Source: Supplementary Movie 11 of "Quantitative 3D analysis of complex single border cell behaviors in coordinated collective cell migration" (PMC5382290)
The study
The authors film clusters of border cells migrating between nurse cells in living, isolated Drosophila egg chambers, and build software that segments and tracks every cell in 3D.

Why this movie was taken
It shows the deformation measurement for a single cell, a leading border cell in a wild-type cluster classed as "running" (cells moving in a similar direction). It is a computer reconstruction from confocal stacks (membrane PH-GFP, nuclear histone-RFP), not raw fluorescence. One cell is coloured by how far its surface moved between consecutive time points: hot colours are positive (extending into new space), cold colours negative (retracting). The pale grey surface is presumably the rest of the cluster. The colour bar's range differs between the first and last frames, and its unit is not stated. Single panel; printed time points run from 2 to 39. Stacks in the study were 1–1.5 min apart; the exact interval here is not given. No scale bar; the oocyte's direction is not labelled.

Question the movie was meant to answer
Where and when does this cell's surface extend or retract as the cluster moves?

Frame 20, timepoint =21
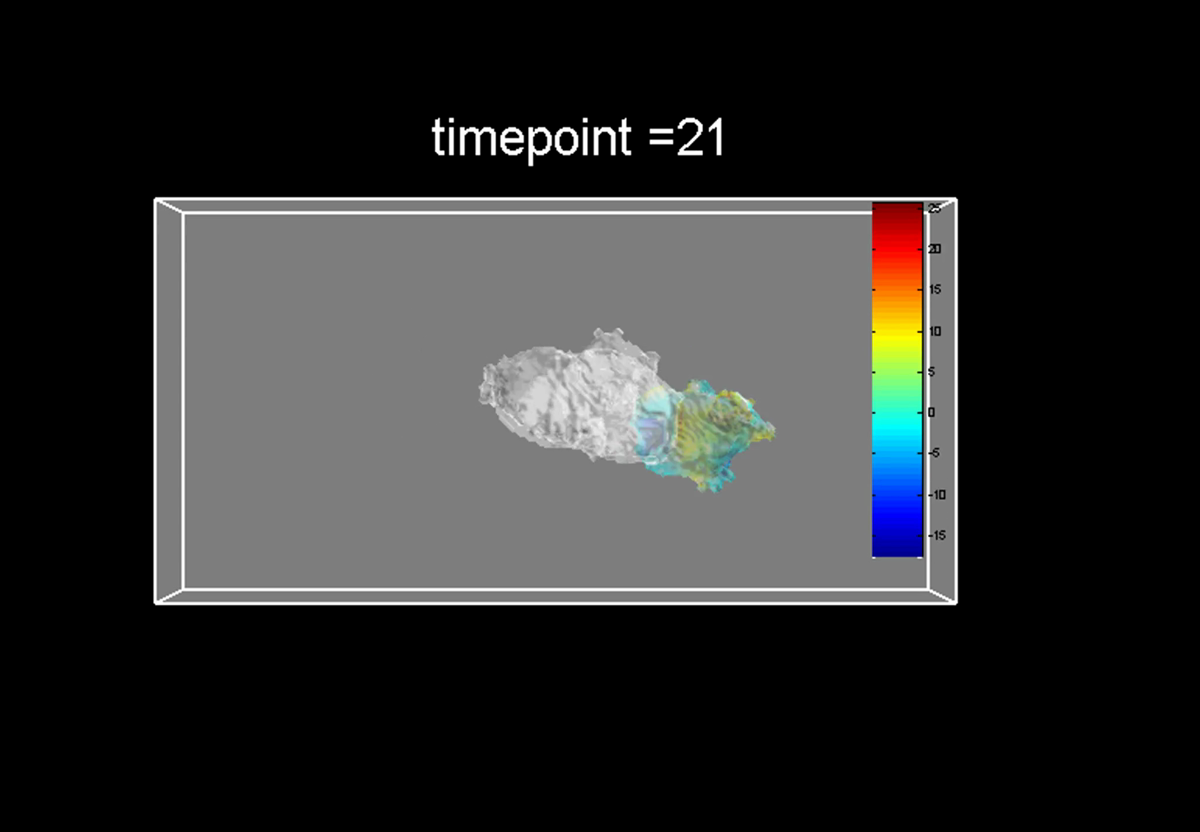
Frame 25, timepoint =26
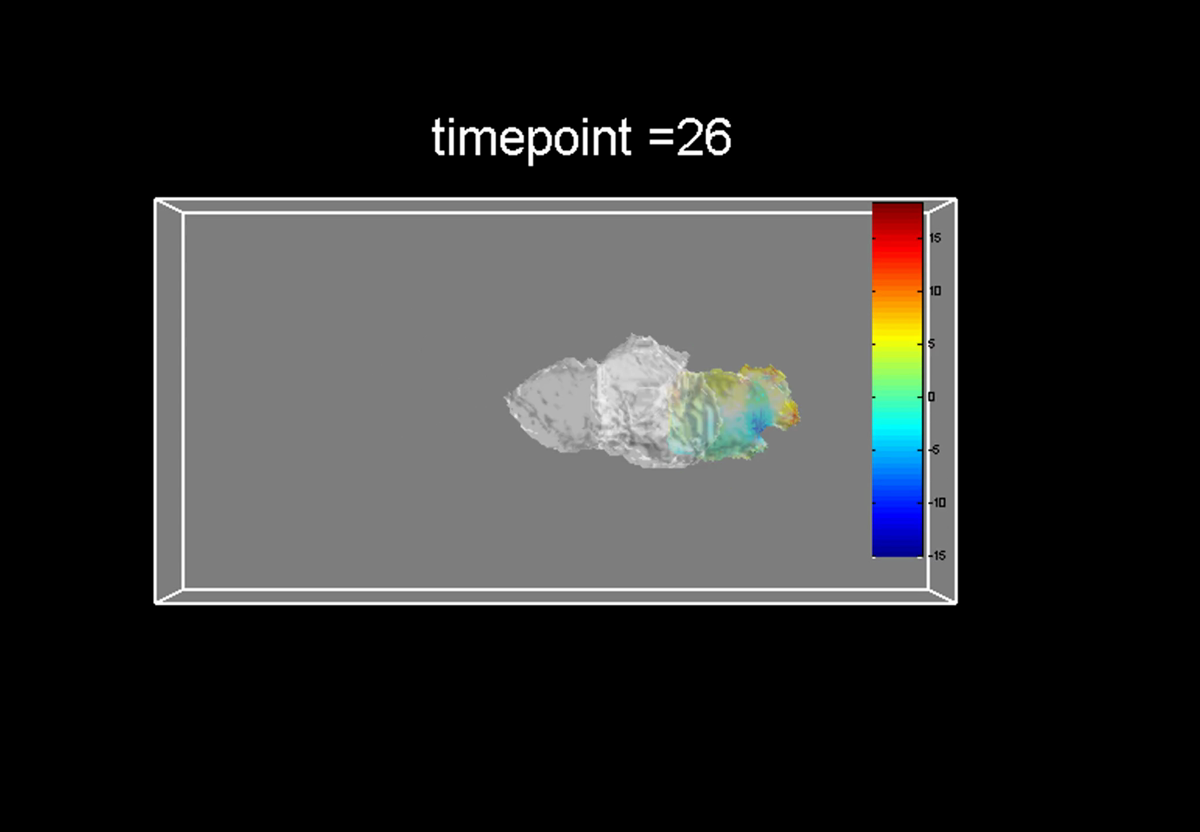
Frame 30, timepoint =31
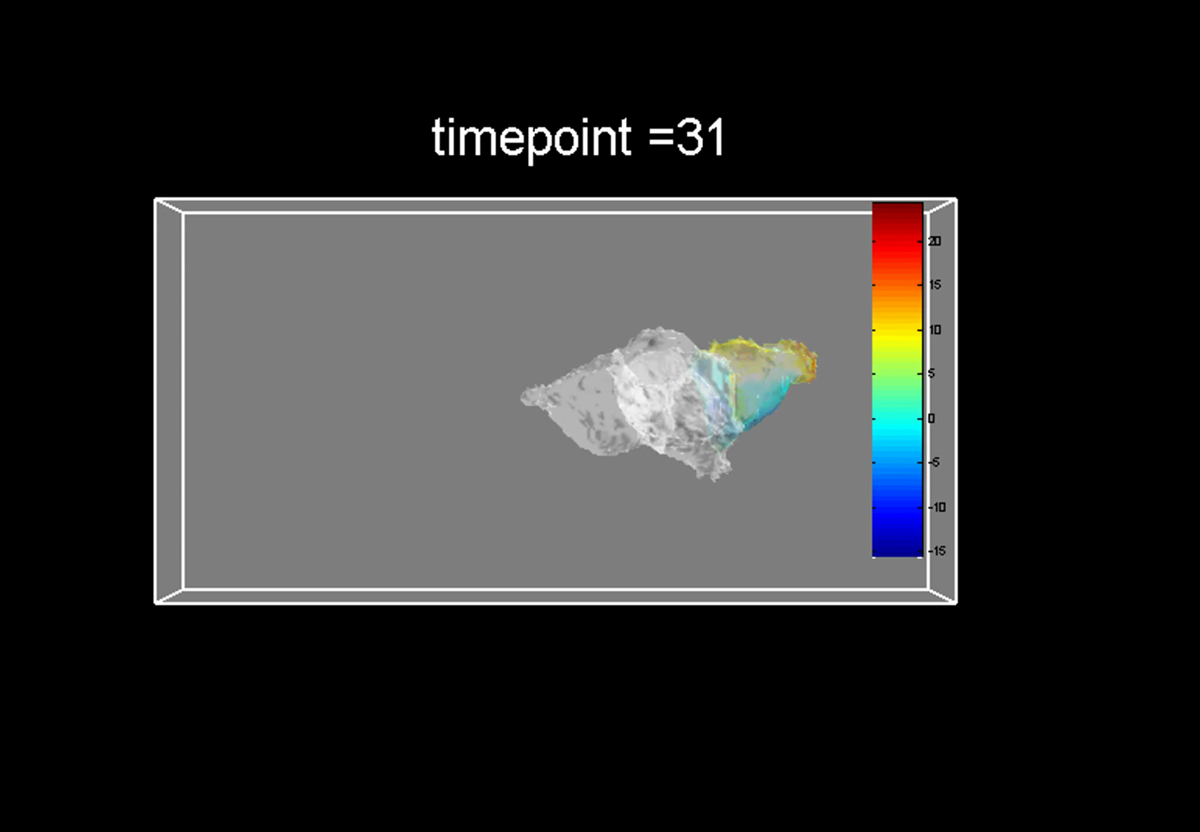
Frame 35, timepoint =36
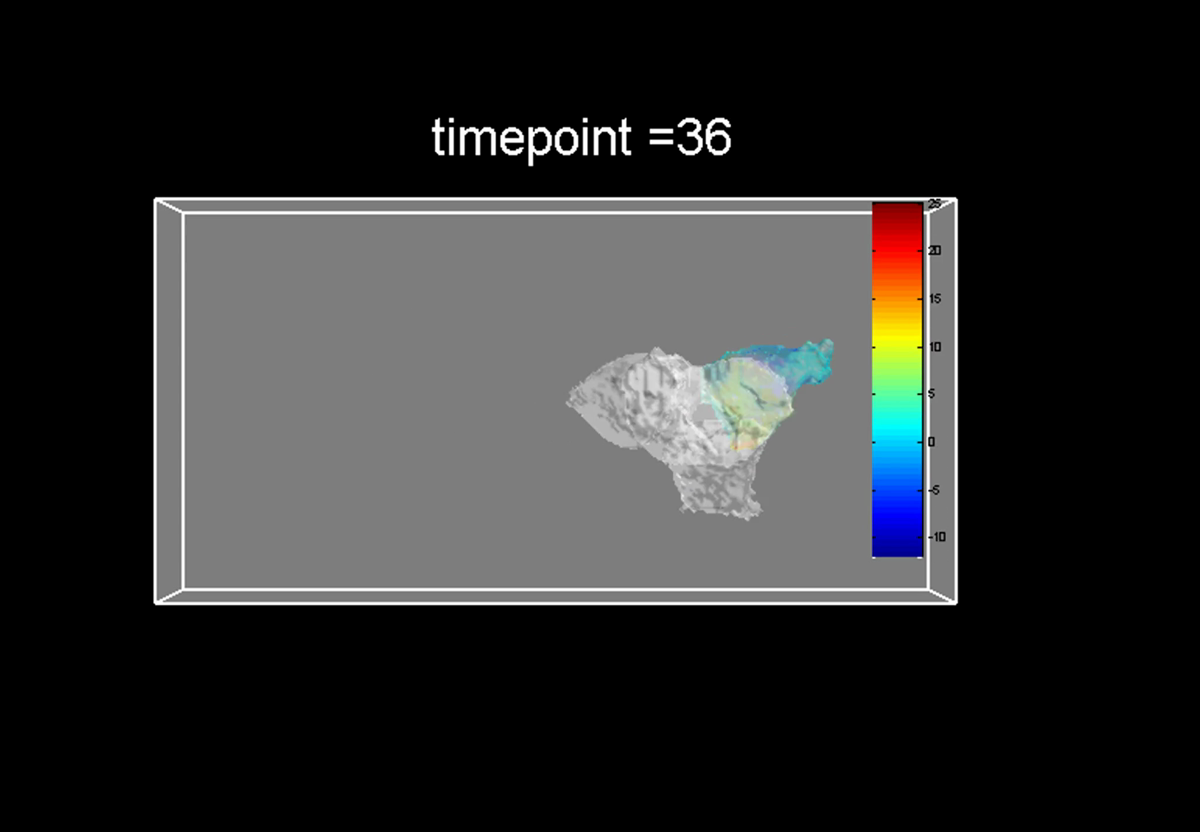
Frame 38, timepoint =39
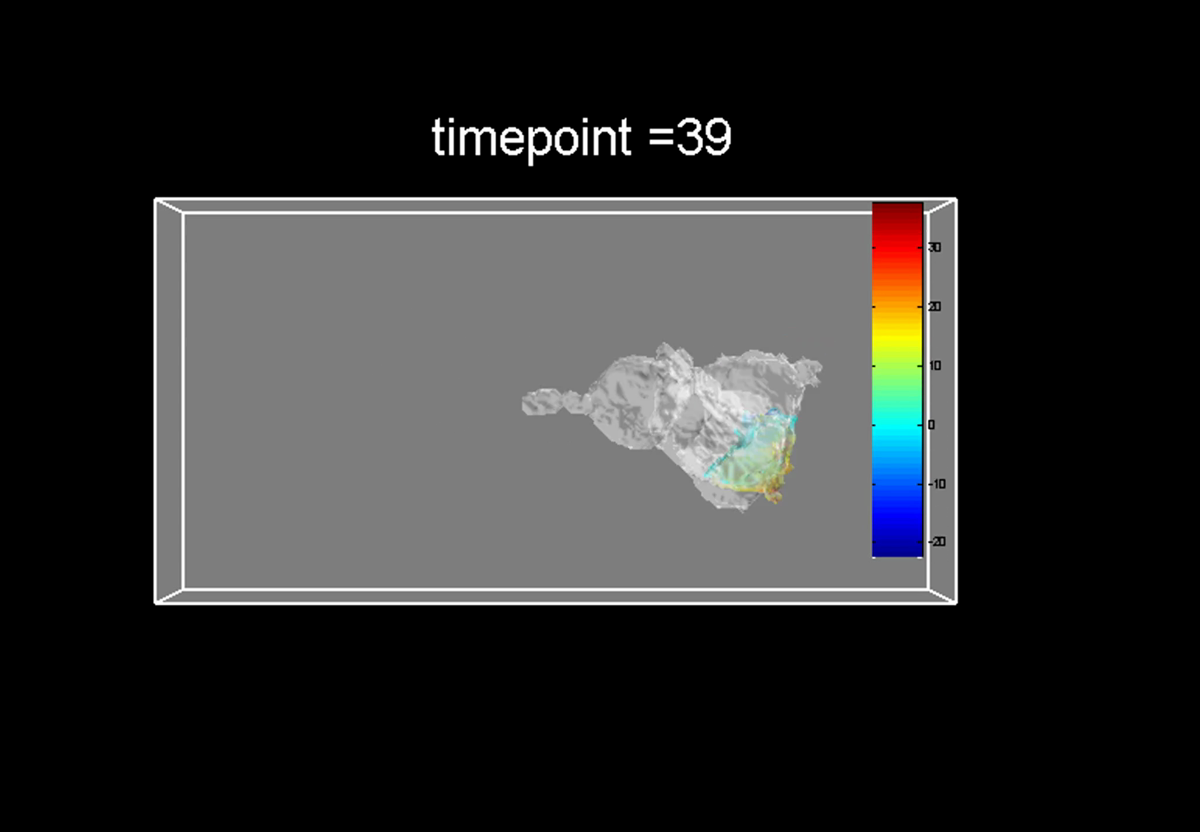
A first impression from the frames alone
The leader leaves the tip by extending its underside while a follower holds the front. Seen: at time point 36 the leader's rear and underside extend as its upper flank turns slightly negative. At 37 a lower lobe extends strongly, and at 39 only a wedge on the lower side carries the measurement while an unmeasured body occupies the front. The earlier notes, using the study's cell-coloured movie, place another nucleus in that front body. Established: border cells are known to exchange positions. Inference: the measurements suggest that the leader actively protrudes into a new position rather than simply retracting and being overtaken. The sign change on its flank begins before the new lobe is obvious, so it could be an early mark of a leader change. The thin tip changing owner in one step keeps a tracking swap possible.

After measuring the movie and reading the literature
Leading cell slides behind a follower, losing front
In one cluster of migrating fly egg-chamber cells, the leading cell extends its underside and ends up behind and below a neighbour, which becomes the front cell; a similar push-and-pull pattern earlier in the same movie did not cost it the lead.

Border cells move as a small cluster, and the cell at the front is not always the same one. This movie follows one leader until it stops leading. All that follows is one event in one cell; no independent repeat was measured and the raw fluorescence is not available.

The reported sequence is there. With each frame read against its own colour bar, the upper flank at tp36 retracts (median -5.2) while the underside extends (+6.3). The underside stays positive at tp37 (+10.3) and tp38 (+7.5), and at tp39 only a lower wedge is coloured. A different regional split gives a weaker tp37 value, +1.5 for the lower third. Supplementary Movie 3 shows the same cluster. There the leader's nucleus starts in front, is hidden behind the orange follower at tp37 and reappears below it at tp38-40, while the orange and green nuclei keep separate paths. I infer a real exchange of places, at about 70%.

The handover of the tip is less secure. Between tp38 and tp39, 57% of the leader's coloured area passes to other cells in one step, yet the front outline hardly changes (IoU 0.87). Segmentation may have given the same piece of membrane to a new owner, so when the tip changed hands is uncertain.

Two measurements go against the proposed early mark. The same pattern, upper side retracting and lower side extending, occurs at tp13 and tp16 (tp16: -4.7 and +2.9), and the cell then stays in front until tp38. Of two episodes decoded, only one preceded leader loss. Also, the leader's nucleus was already being covered by the orange cell from tp32, before the underside lobe formed. So the underside extension was not clearly the first step.

Whether the leader pulled itself round or was displaced by the orange cell, which has a forward spur at tp37, is untested. The polar-cell axis also reorients, so turning of the cluster may contribute.

The source paper already states that leading cells can end at the side or rear and that border cells 'reach around' neighbours during exchange; Movie 10 labels this directly. It does not point out this event: its figures from this cluster stop earlier, and Movie 11 is cited only for an active front edge. What is left as new is one undescribed instance of a known behaviour, in the cluster used as the running example. Tracing both membranes in raw stacks at tp32-39 would settle who owned the tip.

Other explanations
1. Tip mis-assigned by segmentation (about 50% for the one-step timing; compatible with a real exchange). For: 57% of coloured area changes owner with front outline IoU 0.87; volume is constrained. Against: does not explain the nucleus below at tp38-40.
2. Nuclear identity swap (about 10-15%). For: the nucleus is hidden at tp37; linking uses overlap and distance. Against: smooth orange and green tracks, no unexplained nucleus left in front. A mix-up with a polar-cell nucleus was not excluded.
3. Cluster turning (about 30% as a main contributor). For: polar axis reorients at tp36-40, green cell moves under the cluster. Against: the trailing blue cell keeps its place.
4. Passive displacement by the advancing orange cell (about 45%). For: the leader's nucleus is progressively covered from tp32; orange has a forward spur at tp37. Against: the strong underside lobe. Undecided.
5. Clipping or colour-scale artefact (below 5%): each frame's own bar used; clip at most about 7 px.

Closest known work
Nearest: PMC5382290 (source, opened). Same: leaders leave the front; internal 'reaching around' extensions accompany neighbour exchange, illustrated by Movie 10. Left as new: only that one such event also occurs at the end of the cluster used as the running example.
PMC9556596 (opened by keyword only): light control of Rac1 in leader border cells switches protrusions and cables; the passages read do not describe a leader passing behind a follower.
Abstracts only: PMC6718686 (protrusion restriction to leaders), PMC8129793 (tumbling clusters after loss of nonstop), PMC13128136 (model with tangential force along border-cell interfaces).
Earlier live-imaging papers on border-cell position changes are recalled from memory, were not found in this search, and are leads only.

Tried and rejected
- Early-mark reading: the pattern occurs at tp13 and tp16 without leader loss, and covering of the nucleus begins before the underside lobe.
- Imaging-volume edge cutting off the leader: Movie 3 shows the tip at most about 7 px past the cut, without the flat edge.
- Movie 7 ('without neighbor exchange') as this cluster: nuclei arranged differently, so no contradiction with the paper's metric is claimed.
- First whole-cluster masks included the box frame and were replaced.
- tp34 decoding unreliable: scattered values, zero read in the wrong part of the bar.

